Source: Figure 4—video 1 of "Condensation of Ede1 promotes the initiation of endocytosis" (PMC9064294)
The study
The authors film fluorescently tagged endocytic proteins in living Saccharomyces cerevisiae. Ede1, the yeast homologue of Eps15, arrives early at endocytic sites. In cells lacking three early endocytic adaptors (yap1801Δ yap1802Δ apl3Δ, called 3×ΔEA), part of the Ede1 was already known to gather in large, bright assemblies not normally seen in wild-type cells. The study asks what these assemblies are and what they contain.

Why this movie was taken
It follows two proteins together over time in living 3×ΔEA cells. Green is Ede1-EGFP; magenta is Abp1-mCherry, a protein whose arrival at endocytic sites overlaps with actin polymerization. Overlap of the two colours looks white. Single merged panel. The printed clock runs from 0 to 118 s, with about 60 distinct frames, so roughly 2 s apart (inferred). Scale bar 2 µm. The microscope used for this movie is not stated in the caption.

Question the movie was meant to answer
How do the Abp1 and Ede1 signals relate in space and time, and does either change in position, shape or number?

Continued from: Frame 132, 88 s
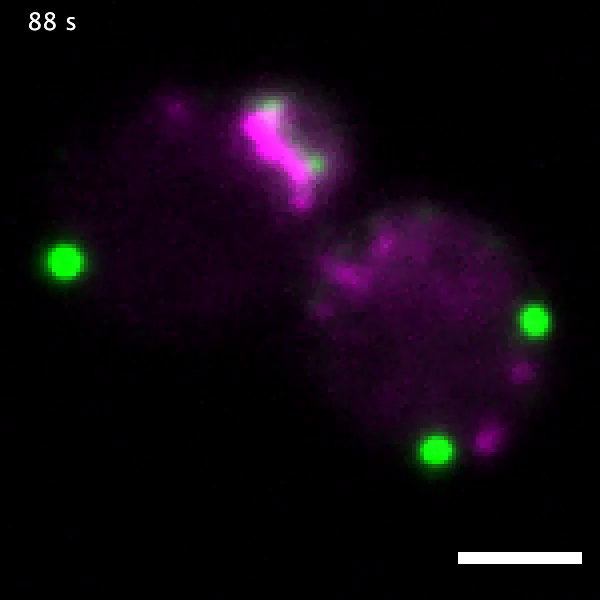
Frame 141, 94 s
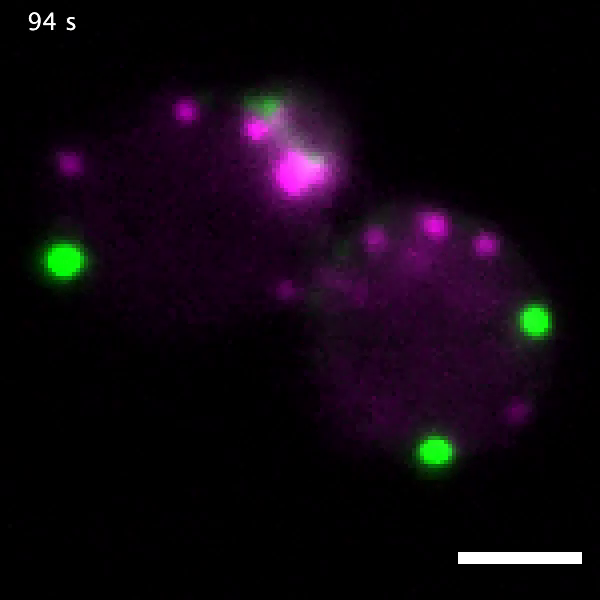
Actin assembly at the left cell's presumed neck is becoming concentrated at the edge nearest the right cell as the other edge finishes its round. The continuous Abp1 band narrows in the middle by 90 s and separates into two masses. The far mass shrinks to a small patch on the mother side and uncovers its Ede1, while the near one grows until it overlaps the Ede1 spot by 94 s. Neighbouring sites assembling and disassembling actin on their own schedules explain this better than one actin structure sliding along the neck.

All three Ede1 assemblies remain bright, compact and free of visible Abp1, so recruitment has paused without dispersing them. The patch near the lower assembly peaks around 90 s and is gone by 94 s without touching it, supporting an independent site with an ordinary lifetime of about 10 s.

Elsewhere, the right cell's patches facing its neighbour fade, and three discrete ones sharpen along its cortex by 92-94 s. On the left cell's cortex, well away from its assembly, a faint Ede1 spot visible for over 20 s weakens as Abp1 appears on it at 90 s: an ordinary site completing the normal order while the assemblies are quiet.

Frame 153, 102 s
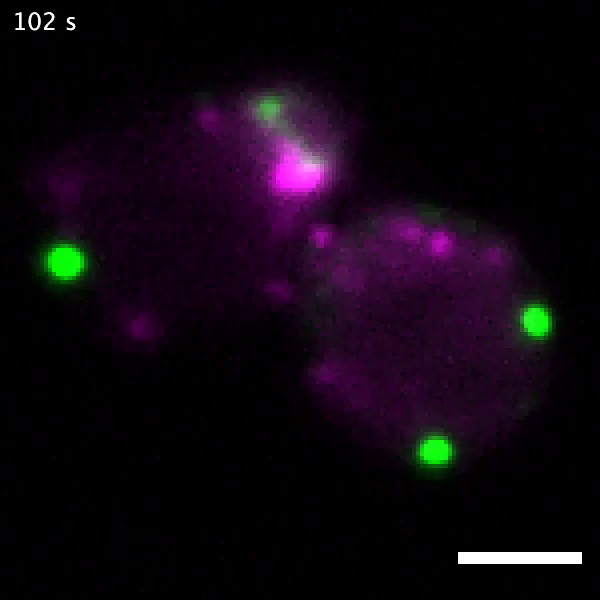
All three Ede1 assemblies stay in an actin-free pause, bright, compact and in place while endocytosis continues elsewhere. The side assembly has now gone about 14 s without clear Abp1, so actin visits are irregular, and an assembly needs no continual actin contact to persist.

Ordinary actin structures are mostly finishing. The right cell's brightest patch holds at the cortex through 96 s, stretches inward over 98-100 s, then leaves a dimmer spot about 0.3 µm deeper by 102 s. This fits slow assembly followed by rapid internalization and disassembly, though its two lobes at 100 s may be neighbouring sites. Its two flanking patches fade, while new ones appear where the cells meet from 96 s and on the left cell's cortex at 100 s.

At the presumed neck, the far edge loses its last Abp1 patch and keeps its Ede1. The near mass stays strong until 100 s, longer than one usual burst, then contracts slightly toward the mother, re-exposing bud-facing Ede1. Overlapping sites probably sustain it.

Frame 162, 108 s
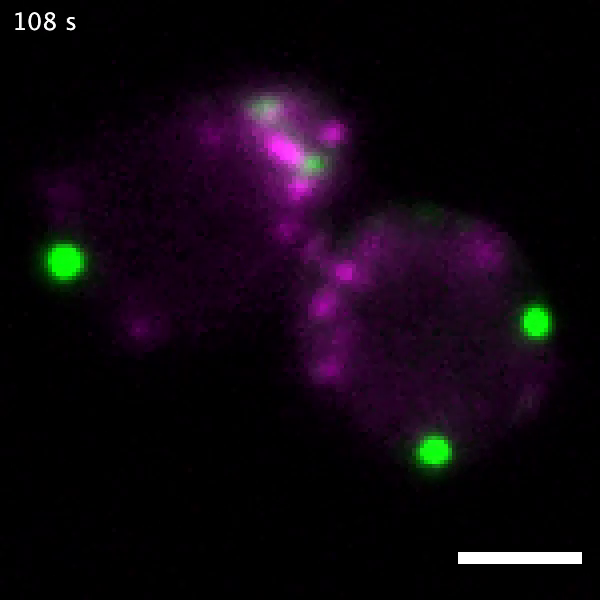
Endocytic actin at the presumed neck is separating into sites with different fates, supporting the idea that the long-lived near-edge mass was several overlapping bursts. By 104 s its Abp1 becomes two-lobed, and by 106 s one part lies along the Ede1 strand while the other sits toward the mother and shrinks. The strand portion stays bright at 108 s, the near Ede1 spot between them is uncovered again, and the far spot pales, perhaps as actin returns. An Abp1 patch also sharpens on the bud at 108 s.

The right cell's older patches fade by 106 s, while Abp1 builds at several points on the side facing its neighbour from 104 s, at least partly where faint Ede1 lay before, the normal order.

All three assemblies remain bright, compact and free of clear Abp1. The side assembly has paused for about 20 s; the left cell's has shown no clear contact since its second round faded at about 42 s, so recruitment differs greatly between assemblies, and persistence does not depend on it.

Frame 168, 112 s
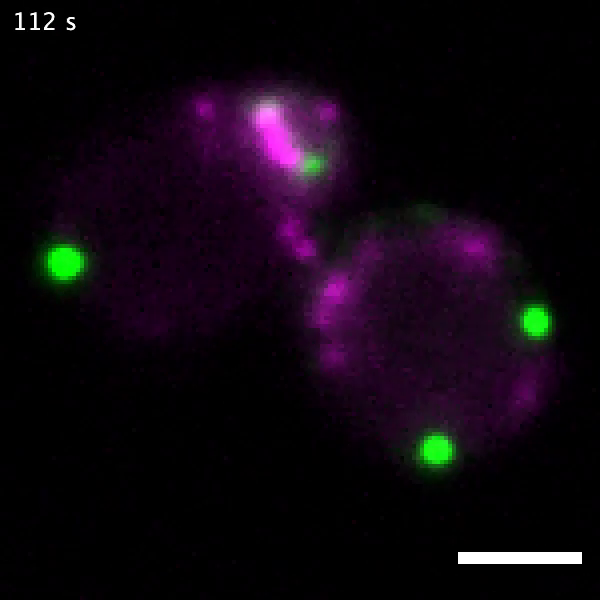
The far edge of the left cell's presumed neck has now entered its actin phase, confirming the return suspected at 108 s. Abp1 overlaps the far Ede1 spot strongly by 110 s and, by 112 s, forms a continuous band of about 0.9 µm along the Ede1 strand, stopping at the near Ede1 spot, which stays exposed. The mother-side patch below that spot shrinks at 110 s and is gone by 112 s. Neighbouring Ede1-marked sites firing in turn, as at 74-76 s but from the opposite direction, probably explain this. The bud patch dims while moving about 0.35 µm, consistent with a departing actin-coated vesicle.

Ordinary sites keep progressing: between the right cell's two assemblies, faint Ede1-containing signal gives way to Abp1 by 110-112 s, and two patches sharpen on the left cell where the cells meet. That Abp1 lies over 1 µm from either assembly, so all three remain bright, compact and free of clear Abp1.

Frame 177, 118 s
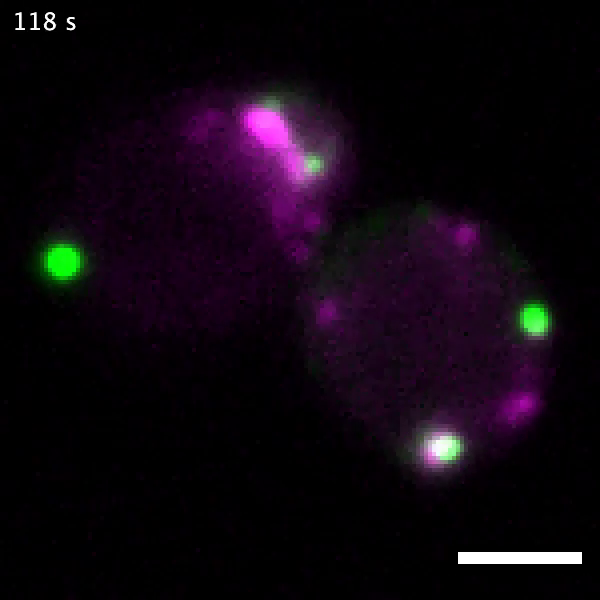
Actin returns strongly to the right cell's lower assembly, its strongest burst since the one that ended near 30 s, so this Ede1 body can engage the actin machinery fully again after only weak rounds and a long quiet spell. Its Ede1 pales slightly at 114 s, Abp1 clearly overlaps it by 116 s, and by 118 s Abp1 covers much of it and projects along the cortex on one flank. The Ede1 is reshaped again: its brightest part shifts about 0.15 µm along the cortex, away from the Abp1 flank, leaving a dimmer shoulder under the Abp1. This resembles the start of the earlier deformation, although a second Ede1 site arriving beside it could look similar. The movie ends before Abp1 leaves or the body recoils. The side assembly gains weak Abp1 on one edge, probably an early new round; the left cell's is unchanged.

At the presumed neck, Abp1 shifts toward the mother at the far edge, uncovering Ede1, while reaching and paling the near spot, again consistent with staggered sites.

Over the movie, all three assemblies keep their places while Abp1 visits briefly and irregularly. Repeated endocytosis at a persistent, deformable Ede1 condensate best fits this, though cargo uptake and liquid behaviour need direct tests.

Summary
In budding yeast, Ede1 marks early endocytic sites, and a short actin burst, reported by Abp1, later drives membrane inward. Without three early adaptors that tether it to the membrane, much Ede1 gathers into bright assemblies, probably because it oligomerizes as its cytoplasmic pool rises (PMC4299599), yet endocytic actin still turns over. Three cortical assemblies, one in the left cell and two in the right, persist from 0 to 118 s, and Abp1 visits each more than once. On the right cell's side assembly, Abp1 builds at one margin from 56 to 62 s, then moves inward and is nearly gone by 70 s, leaving the Ede1 behind. This suggests that endocytic structures form at the assembly and depart. The lower assembly becomes two-lobed during a strong burst at 18-26 s, is round by 28 s, has weak rounds near 36 and 76 s, and regains strong Abp1 at 116-118 s. The left cell's assembly is visited at about 4-14 s and again at 32-42 s, then stays quiet. Elsewhere, faint Ede1 gives way to Abp1 at ordinary sites, and actin bursts alternate along the left cell's presumed bud neck.

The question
The movie answers this partly. Abp1 is transient and usually local: it overlaps one part or edge of an assembly, often separates inward or along the cortex, and fades, whereas the Ede1 assembly remains (0-6, 56-70, 80-88 s). Number and approximate position of the assemblies stay constant. Shape changes clearly when the lower assembly becomes two-lobed with strong Abp1 and rounds up as it leaves (18-28 s), and appears to begin changing again at 116-118 s. The side assembly does not visibly stretch toward its departing Abp1, and weak visits leave all three bodies compact. Abp1 patches change in number, position and intensity throughout. The movie cannot show whether membrane or cargo is internalized, whether saturated Ede1 loses material, or whether every contact belongs to the assembly rather than a neighbouring or overlying site.

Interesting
1. The lower assembly deforms and recoils within about 10 s. The Abp1-covered lobe stays in place while an Abp1-free lobe moves out about 0.4 µm and returns, so actin may push or squeeze a liquid-like body rather than drag the part it covers. Other work finds that Ede1 foci recover from bleaching with a half-time of about 5 s (PMC10792233), which fits liquid behaviour. Confidence is moderate, because a second Ede1 structure could mimic this. Unsaturated, faster 3D imaging with and without latrunculin A, plus photobleaching of one lobe, would test it.

2. Assemblies differ in actin recruitment: the side one is visited most often until about 86 s, the lower one has two strong bursts separated by weak rounds, and the left one has only two modest visits and none after about 42 s. All three are engaged together at 32-38 s, which may be chance. The cause of the differences is unknown; membrane contact, coat composition or cell polarity could matter. Longer movies of many cells with Las17 or Sla1, and cell-cycle stage scored, could separate these.

3. Actin bursts alternate between the edges of the presumed neck and sometimes extend along its Ede1 strand (74-94, 108-118 s). Neighbouring sites may trigger one another, or fire independently by chance. Confidence in coordination is low. A septin marker, super-resolution imaging and comparison with randomized firing times would test it.

